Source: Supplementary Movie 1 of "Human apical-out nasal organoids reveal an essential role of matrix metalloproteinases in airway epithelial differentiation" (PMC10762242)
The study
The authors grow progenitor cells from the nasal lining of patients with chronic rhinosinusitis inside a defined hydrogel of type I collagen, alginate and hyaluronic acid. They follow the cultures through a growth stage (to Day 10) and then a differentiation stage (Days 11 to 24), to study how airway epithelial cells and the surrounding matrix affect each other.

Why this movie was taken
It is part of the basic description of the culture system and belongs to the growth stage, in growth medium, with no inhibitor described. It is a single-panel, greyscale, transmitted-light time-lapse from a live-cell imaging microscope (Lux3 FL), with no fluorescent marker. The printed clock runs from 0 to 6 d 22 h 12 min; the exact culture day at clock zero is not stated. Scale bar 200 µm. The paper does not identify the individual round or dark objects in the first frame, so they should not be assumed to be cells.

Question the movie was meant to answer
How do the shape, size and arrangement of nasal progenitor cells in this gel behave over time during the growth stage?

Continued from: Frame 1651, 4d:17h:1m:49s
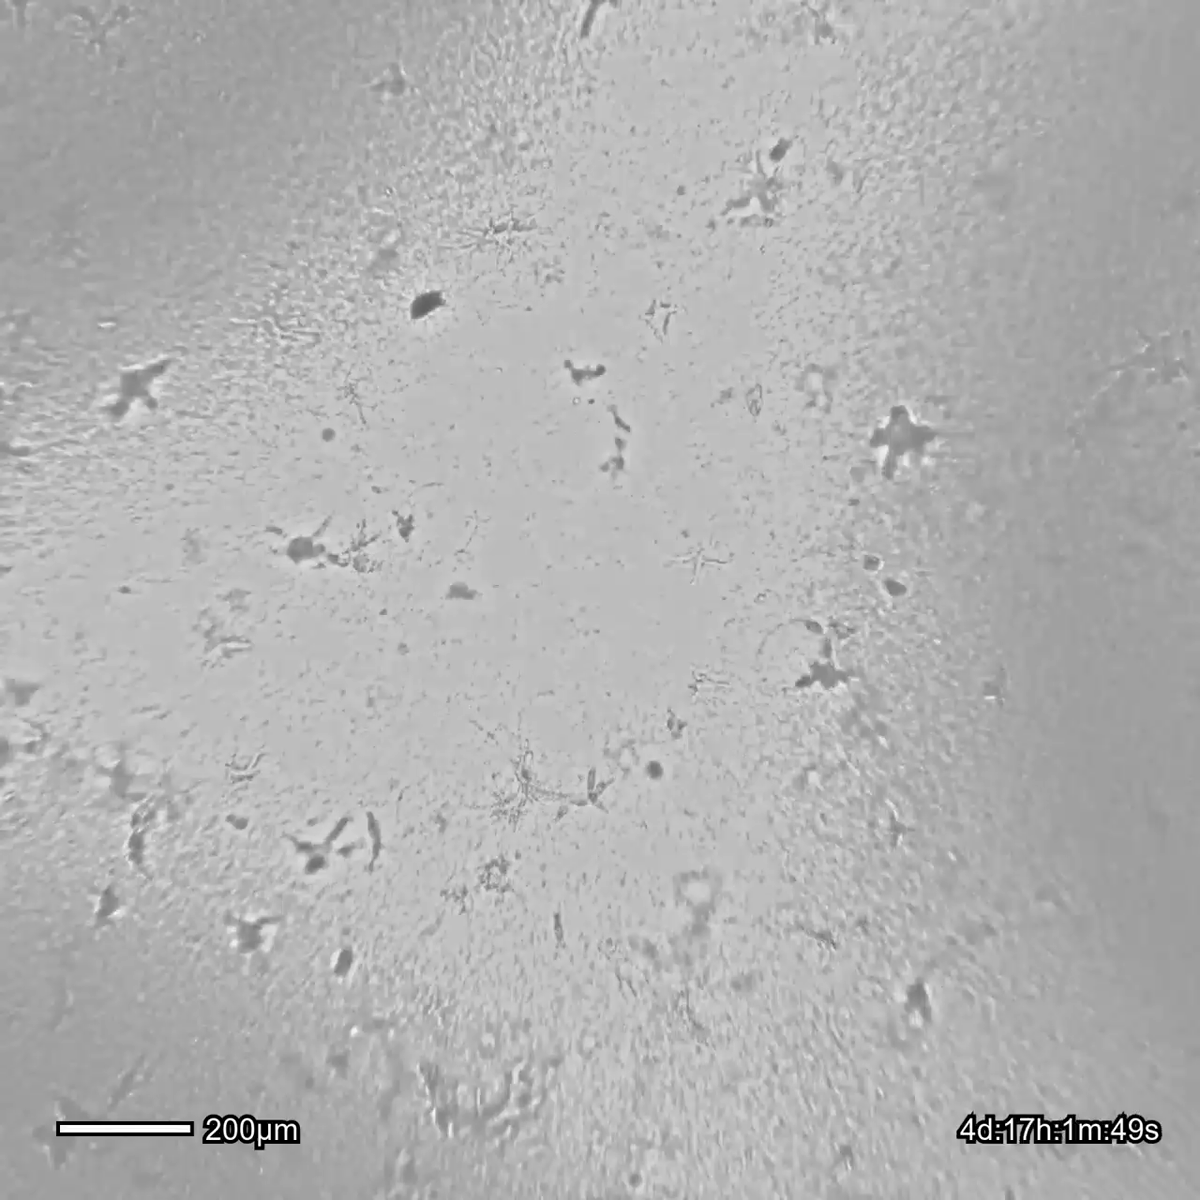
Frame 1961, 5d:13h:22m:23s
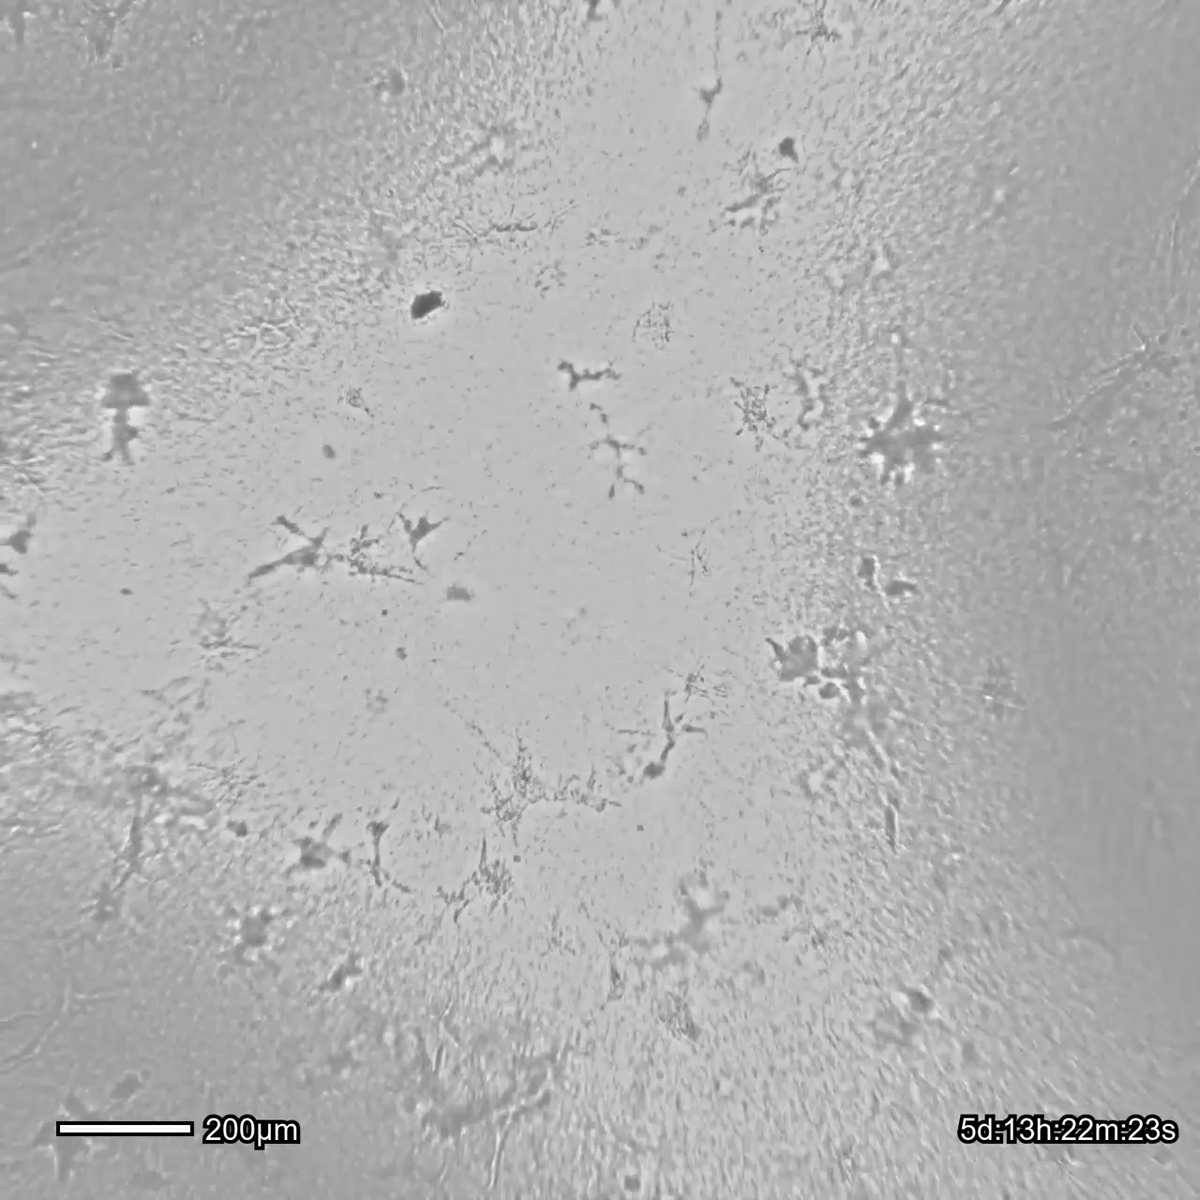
The progenitors are shifting from solitary probing towards cell–cell linkage, while still without a compact, lumen-bearing organoid. In the lower left, the body beside the pocket reaches the cell below it within about three hours; by 5d 3h it also meets material above, making a branched cord roughly 200 µm long that persists. Collagen tension or alignment could steer cells towards each other and cadherin junctions could hold them, but neither is visible.

From about 5d 6h, the paired body left of centre stretches, and with its neighbours forms a nearly continuous string about 300 µm long. A long-rounded body below centre becomes joined to a branched cell, either by late spreading or by contact.

Below and right of centre, a lobed mass about 140 µm wide now occupies the pocket. It may be the first multicellular cluster, although cell number and division cannot be resolved. The far-right pair reappears still linked, supporting a durable contact. The upper-left star draws into a compact two-part body, so contraction continues alongside linkage.

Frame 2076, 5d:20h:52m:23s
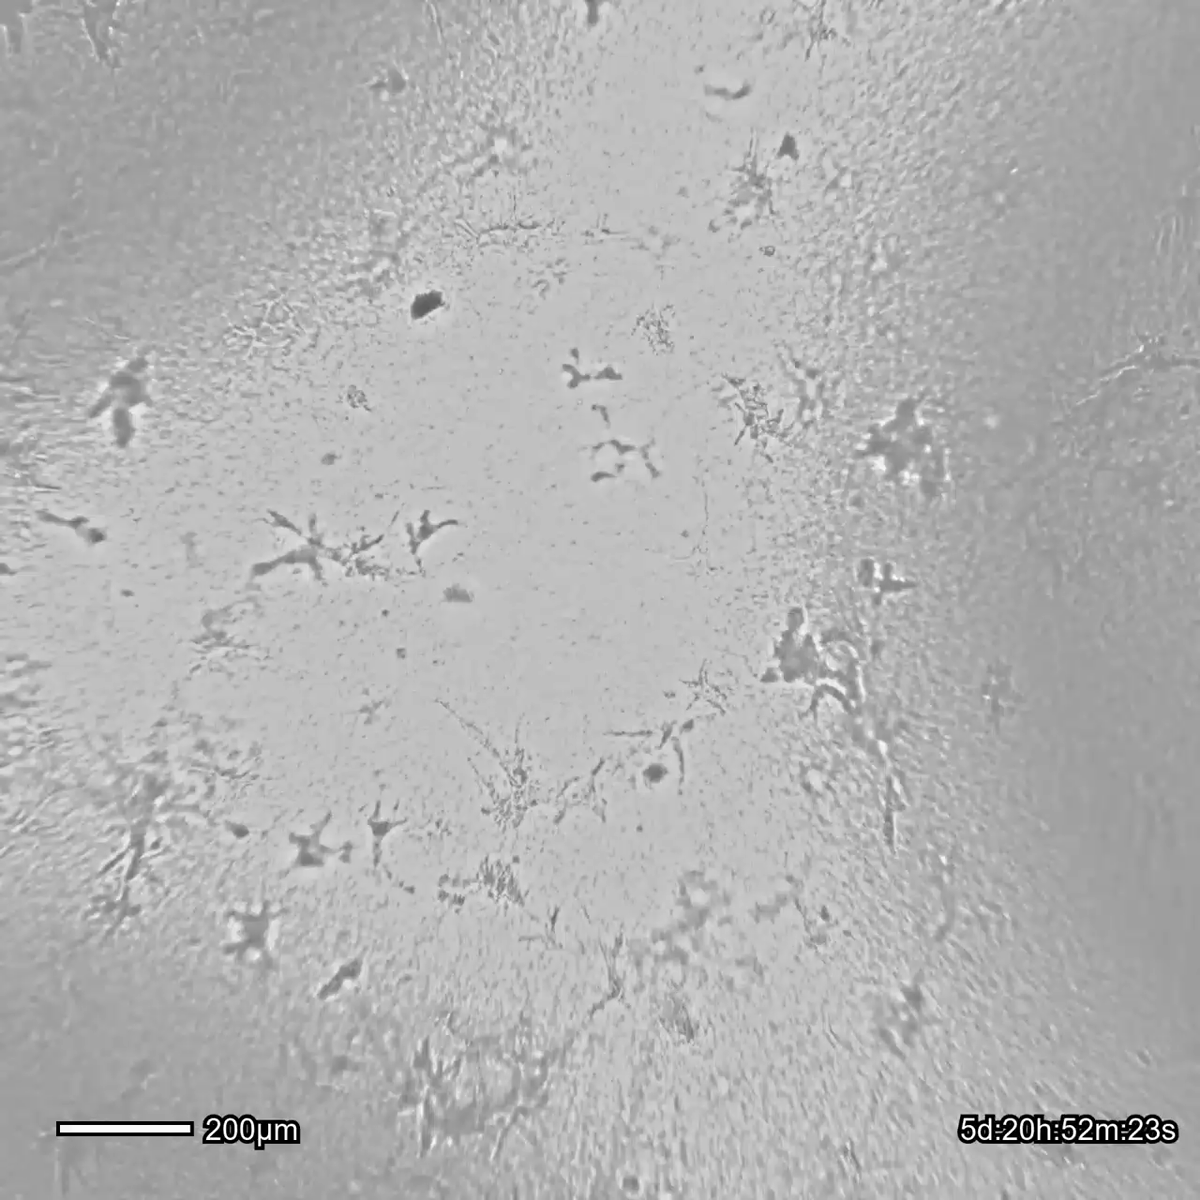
The progenitors are now split between a holding majority and a few very motile cells, and only some of their links last. The lower-left cord persists for all 7.5 hours, and the string left of centre largely does, although fine processes there keep changing. Stable adhesion probably coexists with local actin turnover.

At the left edge, a cell extends into view, shortens by 15h 52min, swings roughly crosswise by 17h 12min, then re-elongates and turns again, ending about 100 µm long. Such rapid reorientation suggests weak, short-lived collagen grips rather than a fixed track. The long spindle near the top similarly collapses into a short, curved body within about four hours.

Below centre, the rounded body separates from the branched cell, so that contact was temporary or only overlap. The lobed mass stays inside the bubble imprint below and right of centre and becomes more solid, while curved bodies or processes arch from its lower and right side into the surrounding gel. Cells that first crawled along the wall may therefore be filling the space, although cell number and division cannot be resolved. No lumen-bearing organoid is evident.

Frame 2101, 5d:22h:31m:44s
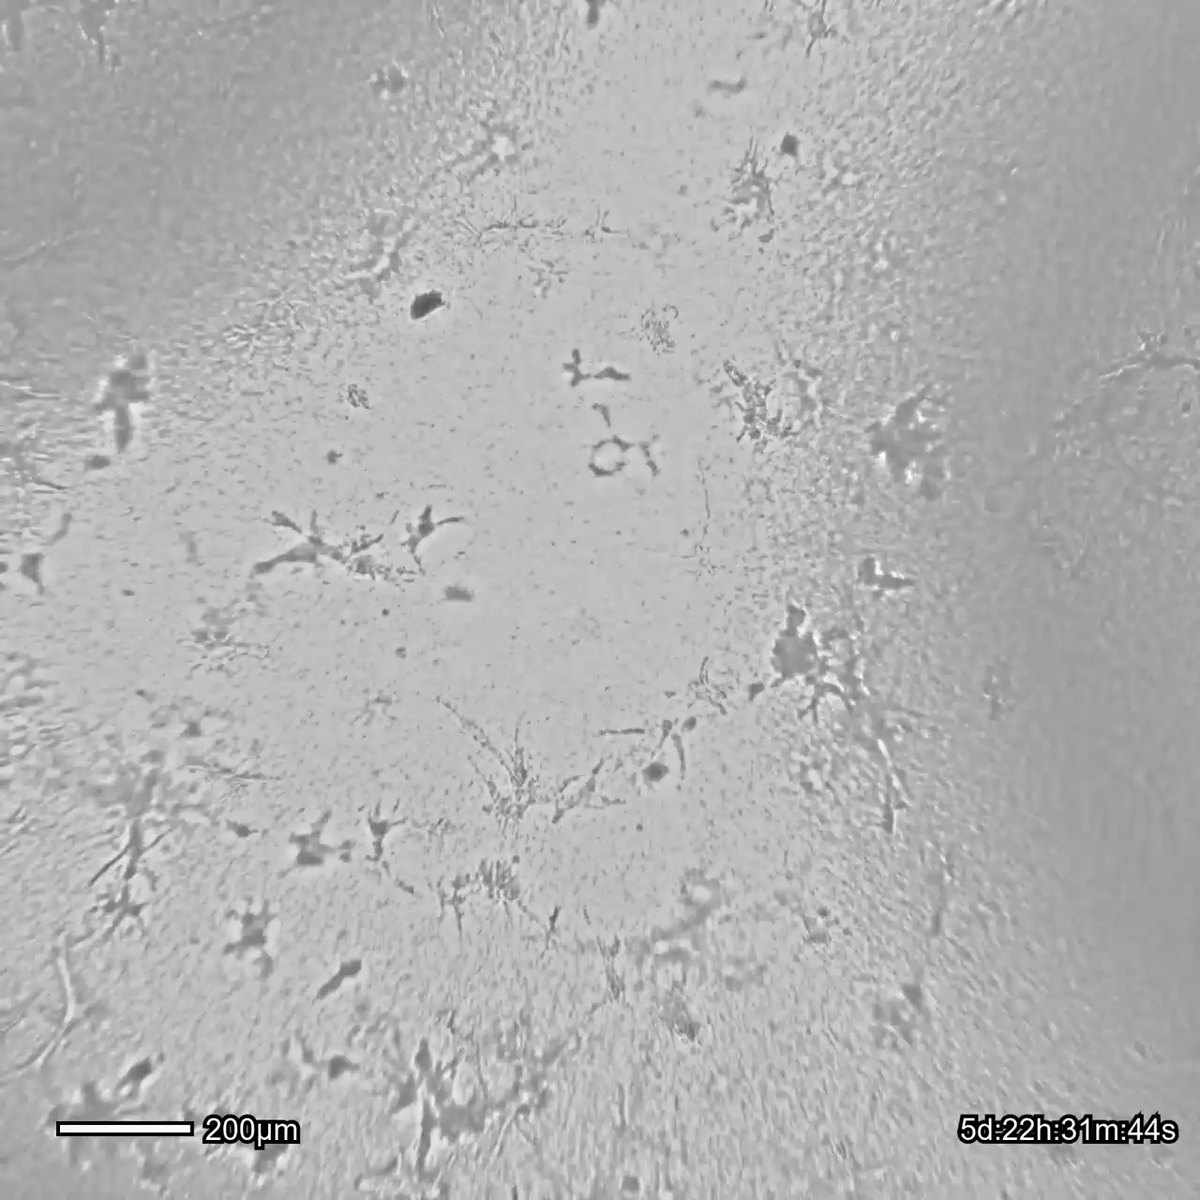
The progenitors still combine lasting links with rapid local reshaping. Below the upper centre, an open, branched cell or small cell group curls inward, and by about 21h 52min its processes appear to meet in a ring roughly 55 µm across, which persists to the end. Contact between processes around gel is the likeliest reading; no continuous epithelial wall or lumen is shown.

The left-edge cell swings from crosswise to lengthwise within 40 minutes, stretches, then gathers into a compact body with a thin extension, again suggesting short-lived collagen grips. Below the upper-left star, a small rounded body emerges and moves about 35 µm away in 40 minutes. This could be a neighbour crawling out or a separating daughter, but no division was seen.

The lower-left cord and the string left of centre hold. The retreating condensation shadow merely unmasks several cells and a strand roughly 200 µm long beside the cord, possibly a cell process or matrix fold.

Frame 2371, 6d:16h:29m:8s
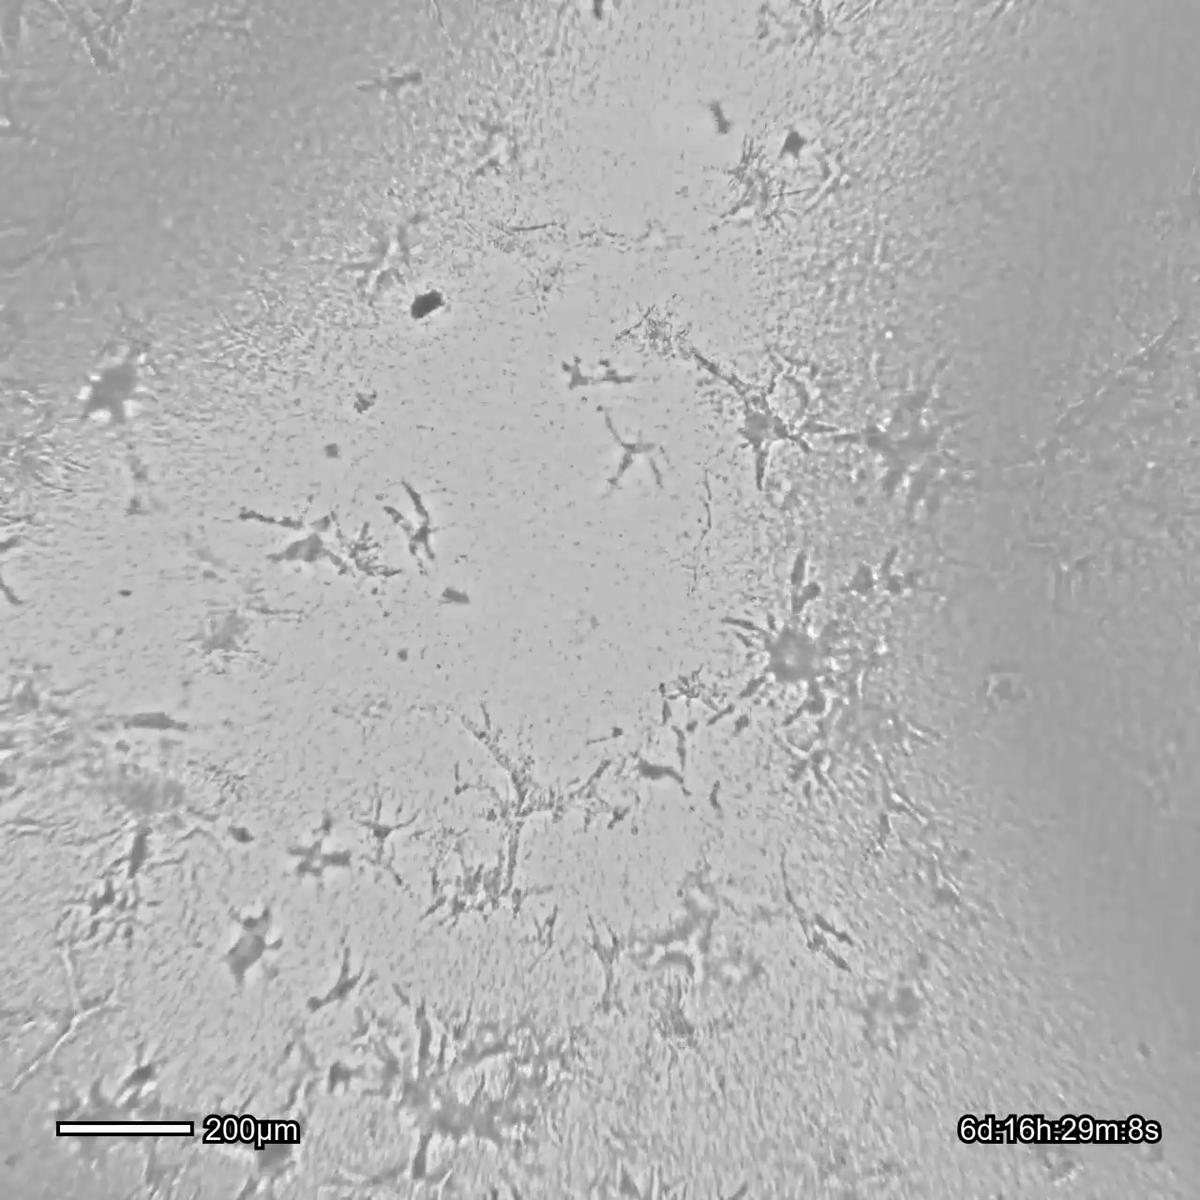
The progenitors are shifting towards a loose, branching network anchored by a few denser groups. Right of centre, a long process or cell joins the jagged cell to its upper-left neighbour by about 6d 10h. By the end another process reaches the body on its right, making an apparent bridge about 400 µm long. Below centre, the branched cell now nearly connects with material beneath it. The mass filling the bubble imprint below and right of centre now has a compact core roughly 75–100 µm wide and radiates several long processes, probably actin-driven probing of collagen by a small cell group. In the lower left, mottled material likewise fills the other imprint at the head of the cord. Near the lower margin a third, branched mass broadens to about 250–300 µm. None shows a lumen.

Other contacts fail: the ring opens between 6d 1h 31min and 4h 31min into a Y-shaped body, so it was a temporary meeting of processes, not a lumen. The string left of centre also loosens as its right-hand cell separates, while the lower-left cord largely holds. Myosin tension probably overcomes weaker junctions.

At the left edge, a spindle visible from about 6d 0h 30min holds its place, then from about 3h 30min glides lengthwise at roughly 80–90 µm per hour until it fades by 7h: fast, directed migration. Division remains unresolved.

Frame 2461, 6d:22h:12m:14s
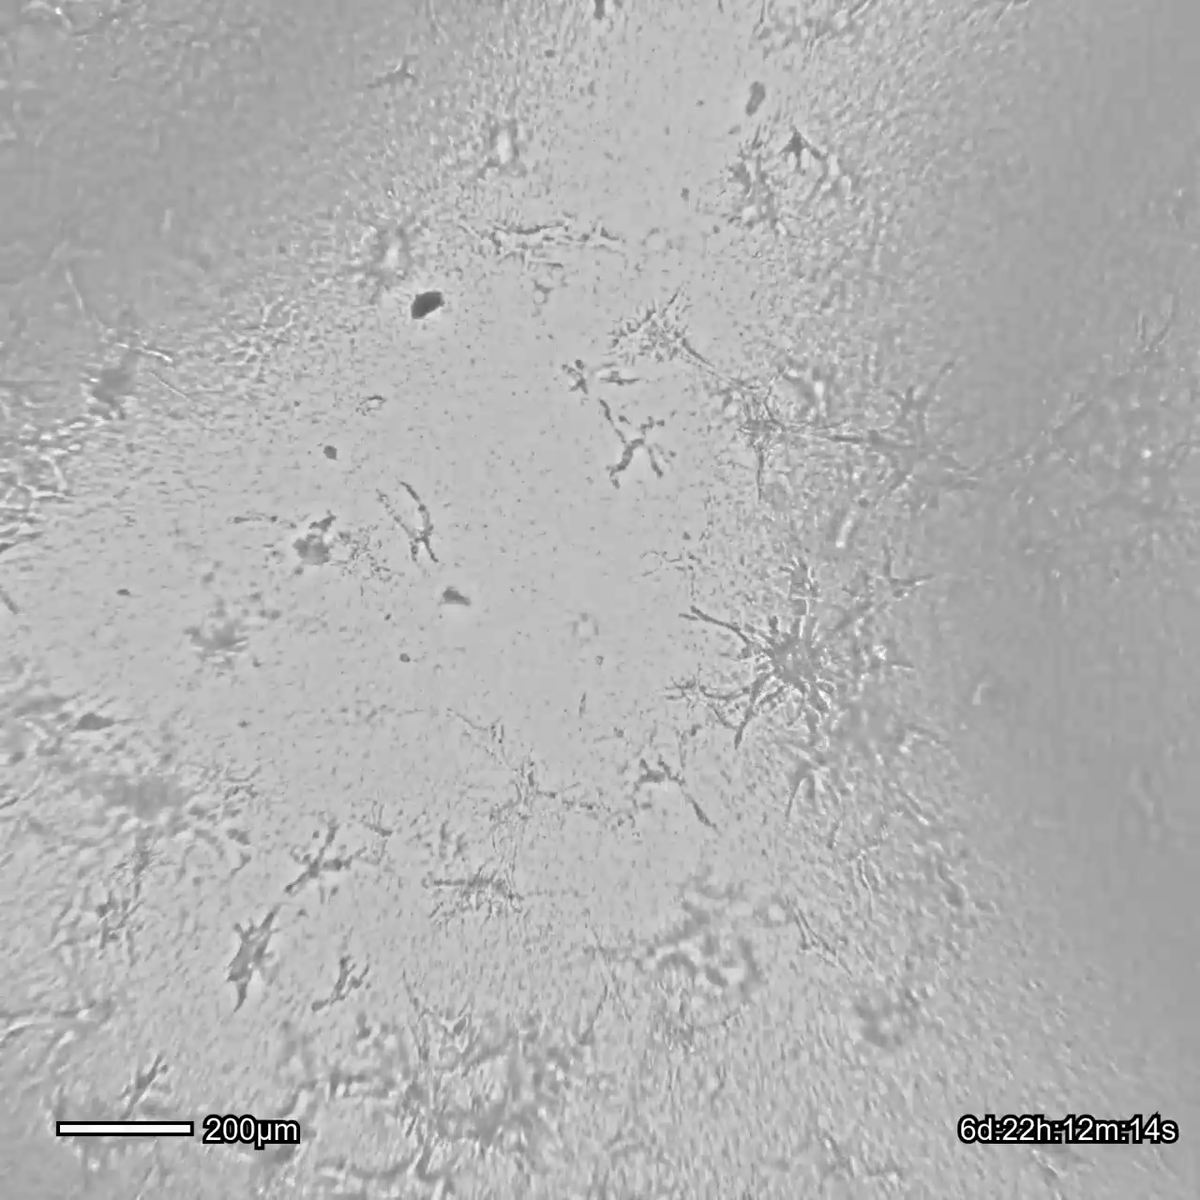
The progenitors are still exploring the gel and forming tentative links as the movie ends, with no lumen-bearing organoid. In the lower left, a jagged cell stretches from about 105–125 to 160 µm while the star-shaped cell above it extends a process towards it, narrowing their gap from roughly 80 to 25–35 µm. Tension along shared collagen fibres could guide this, but chance is possible. Below and right of centre, the mass in the bubble imprint, already radial, becomes a fuller starburst: one process grows until its tip lies about 180 µm from the middle of the core, up from about 110 µm. A small group is probably protruding outward while its core stays anchored in the pocket. Some of its finest spokes appear at the first focus change and need not be new.

Other cells behave differently. A short spindle near the top reorients and moves about 60 µm, whereas the paired body left of centre draws in by 20h 22min, further loosening its string. The bridge right of centre largely persists.

Within the first 20 minutes many branches thin or fade together across the field and the whole view shifts by about 3 µm, so refocusing, perhaps at handling, is likelier than network breakdown. Division was never resolved, so proliferation remains unproven here.

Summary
Nasal progenitors in this collagen–alginate–hyaluronic acid gel probably spread by gripping collagen through integrins, pushing out actin-driven processes and pulling with myosin. For about two days most stay round, compact and still; the large early spheres, gone by 9.5 hours, were almost certainly gas bubbles. From about 2d 2h, individual cells lengthen into spindles of 50–80 µm, at different times, and can retract within 40 minutes and re-extend. By 3d 18h many are star-shaped or polarised, though changes in focus and condensation exaggerate how suddenly they appear. From day 4, processes lengthen beyond 100 µm, some cells migrate, and neighbours touch. Cells also crawl along the walls of two bubble imprints, and by 5d 13h to 6d 16h multicellular-looking masses fill these same pockets. Cords and strings of 200–300 µm link other cells; some persist, while others, including a ring of processes, come apart within hours. At 6d 22h the culture is a loose, branching network with a few dense groups, the clearest a starburst with a compact core. No lumen-bearing organoid is shown, and division is never resolved.

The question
The movie answers partly. Shape is clearest: rounded bodies at 0d become a few spindles at 2d 4h, many-pronged cells by 4d 17h, and long, branched cells or groups at 6d 22h. Size increases mainly as reach, from specks of 15–25 µm to processes beyond 100 µm and a starburst over 300 µm across with a core of roughly 75–100 µm. Arrangement shifts from isolated cells (0d to 3d 4h) to tentative contacts (4d) and a partly connected network with local masses (5d 13h to 6d 22h). Cell number, volume, division, identity and true junctions remain unresolved, because there is no marker and focus and shadows vary. One field cannot show how typical this is.

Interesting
First, gas-bubble imprints seem to seed groups. In the lower-left pocket a body circles the wall in about five hours per lap, at roughly 60 µm per hour; in the second, a body crosses more than half the rim in under four hours. Both pockets match first-day bubble positions and later fill with dense material, and the starburst grows from one of them. Epithelial cells on concave walls of 60 µm radius build more cortical actin, which needs myosin activity (PMC6721614), so curvature could help. Confidence is high for the location, moderate for single-cell crawling and low for mechanism; casting pockets of defined size and tracking labelled cells in 3D would test it.

Second, the spreading cells look mesenchymal. They could be progenitors in a reversible, migratory state, since TGF-β1 raises mesenchymal markers in primary nasal epithelial cells (PMC5471256), or contaminating fibroblasts. Another movie of this study, from the later differentiation stage, shows smooth-edged, branched and rounded bodies in this gel system, so the cultures can build epithelium, but it does not follow these cells. Staining for p63, keratin 5, E-cadherin and vimentin, with lineage labelling, would distinguish these.

Third, the cells may be deforming the matrix. From 3d 20h to 6d 16h fine gel texture moves 10–20 µm in the lower half of the field, downward on the left and leftward on the right, roughly towards the mass at the lower margin, while little net movement occurs on day one. Cell contraction of collagen fits, but uneven swelling or settling is possible; beads and low-dose myosin inhibition would test it. Contacts also differ in durability: the lower-left cord and far-right pair last many hours, whereas the ring opens, and live E-cadherin imaging could show why.

